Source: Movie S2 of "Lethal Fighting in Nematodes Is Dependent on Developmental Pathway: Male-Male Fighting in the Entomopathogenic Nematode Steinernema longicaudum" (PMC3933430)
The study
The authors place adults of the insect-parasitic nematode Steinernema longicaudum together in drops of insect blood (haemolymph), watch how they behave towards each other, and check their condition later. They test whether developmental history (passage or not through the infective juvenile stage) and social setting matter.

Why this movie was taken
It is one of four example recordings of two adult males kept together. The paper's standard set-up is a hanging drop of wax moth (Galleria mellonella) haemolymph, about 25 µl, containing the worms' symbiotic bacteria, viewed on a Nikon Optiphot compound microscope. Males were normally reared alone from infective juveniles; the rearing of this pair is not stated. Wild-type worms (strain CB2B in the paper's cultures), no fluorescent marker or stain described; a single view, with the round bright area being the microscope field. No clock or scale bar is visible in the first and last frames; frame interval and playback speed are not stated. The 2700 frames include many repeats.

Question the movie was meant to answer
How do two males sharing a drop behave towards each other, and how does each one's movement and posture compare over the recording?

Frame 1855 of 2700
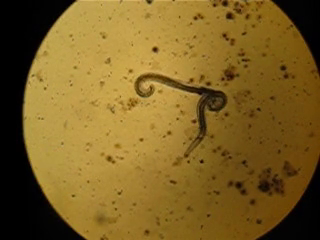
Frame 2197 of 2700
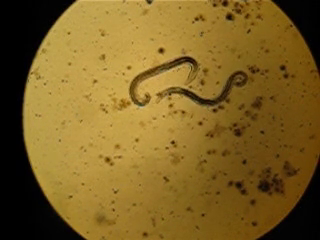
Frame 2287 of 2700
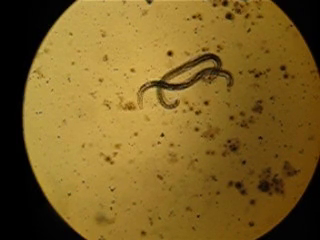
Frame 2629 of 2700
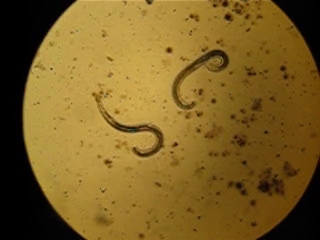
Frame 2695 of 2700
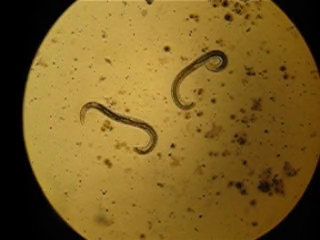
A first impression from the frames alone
After release the front of the disabled male keeps tightening while his tail slowly opens. Seen: at 2002 the front is a single sharp bend and the tail is wound about a full turn. By 2387 the head is folded further under, and by 2541-2695 the front is nearly a ring while the tail is an open hook. Both bends lie on the same side of the body. Inference: a dead, relaxed body or a fixed crease would not be expected to keep tightening at one end as the other opens. A slow contracture of muscle in the squeezed region, perhaps from uncontrolled calcium entry or lost inhibition, with relaxation of the tail, would fit. In C. elegans, dying animals can undergo body wall muscle hypercontraction beginning at the head, so this might be an early stage of dying. Contact with the other male contributes to some changes around 2287-2464.

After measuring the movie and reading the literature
Beaten male worm's head curls further after release
After a rival lets go, one beaten male worm's front end goes from a hook to a ring, a small part of it while the rival is clear of him, and his tail unwinds in steps and is wound up again when the rival re-wraps it.

What went against the finding comes first. Contact is the main confounder, so I kept only four windows in which the rival is clear and refitted each eight times with a jittered trace. The head's mean bend rose in 4 of 4 windows, but every fit rose in only 2 of 4: 11 +/- 4 degrees soon after release and 6 +/- 1 later. The longest window gave 4 +/- 8 from one starting trace and 22 +/- 12 from the other. Contact-free tightening is therefore about 25 to 43 of 146 degrees. The tail's contact-free opening is visible by eye but did not survive jittered fitting. The tests that would show a living, contracting muscle (touch, pumping, calcium, dye) cannot be run on this film.

What is seen, in one victim: the front goes from about 106 degrees of bend at frame 2001 to 252 at the end, from a hook to a ring. Tilting alone cannot do that. The course is not smooth: with the rival against the head the bend fell from about 146 to 106 degrees. The tail does not open slowly. It had unwound to about 182-204 degrees, was wrapped by the rival's tail and left at 309, then opened again with a large step around another touch. The two steady, opposite trends come partly from sparse stills.

The other three fights give little support. In Movie S3 the front bent from 58 to 115 degrees, but that male had been held towards the rear. In Movie S4 a male held at the front had his head straighten. In Movie S1 the front kept swinging. So head tightening appears in 1 of 3, the paired pattern in 0 of 3, and of the two males held at the front only one tightened. A link to squeezing is not shown.

Dying is weakly supported: the C. elegans death contraction is a transient shortening, and no shortening was detectable here.

The paper already says this victim stays 'abnormally bent at both head and tail ends', and that paralysed worms keep a kinked posture 'indicative of muscle contraction' and may move a little or recover. Figures 1 to 4 do not plot posture. What is left as new is a time course in one animal. My preferred reading, at about even odds, is a partly paralysed living male with slowly shifting muscle tone, reshaped by repeated handling. Mostly passive reshaping remains a serious rival.

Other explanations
1) Mainly passive: pushing by the rival, slow elastic creep, sticking to the surface or debris (about 30%). For: most head change and the largest tail steps fall in or beside contact (2351-2366, 2456-2476). Against: simple elastic recovery would open the head bend, whereas two clear windows close it in every fit.
2) Contracture of muscle in the squeezed region (first reader; about 12%). For: the bent zone is about where the rival coiled. Against: of two males held at the front, S2 tightened and S4 straightened, and in S3 an ungripped front tightened.
3) Early dying with a head-first contraction wave (about 5%). In C. elegans that is a transient shortening; no shortening seen here, at about 5 per cent precision.
4) Rolling, tilt, drop flow or fit error alone (about 3%): can explain small window changes but not the hook-to-ring change visible by eye.
5) Tail rewinding as a mating reflex rather than mechanical wrapping: not separable.

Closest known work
Nearest: PMC3933430 (source, opened in part): same animal, bent ends and contraction-like kink already stated; left as new is only the time course in this one victim. PMC5863043 (opened in part): C. elegans death contraction, a travelling transient shortening; it also notes drug-induced nose contraction in worms still alive an hour later. PMC2715377 (opened in part): male tail curling in C. elegans depends on opposing muscles. PMC8280109 (abstract only): levamisole gives spastic then flaccid paralysis in Brugia. Searches found no other paper on victim posture in Steinernema fights; papers outside PubMed Central were not searchable.

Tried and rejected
Threshold segmentation merged worms with debris. Automatic tracking of S4 failed at jumps. The first window analysis was too generous about contact and ignored trace error; replaced by a check. Monotone tail opening rejected because of the rewinding at 2351-2371. Spearman values from a check (head -0.97, tail +0.75) are not evidence of a cause: frames are autocorrelated and contact is mixed in. Real time is uncertain; the legend's 'about a minute' before the grab would suggest roughly 15 frames per second (inference).

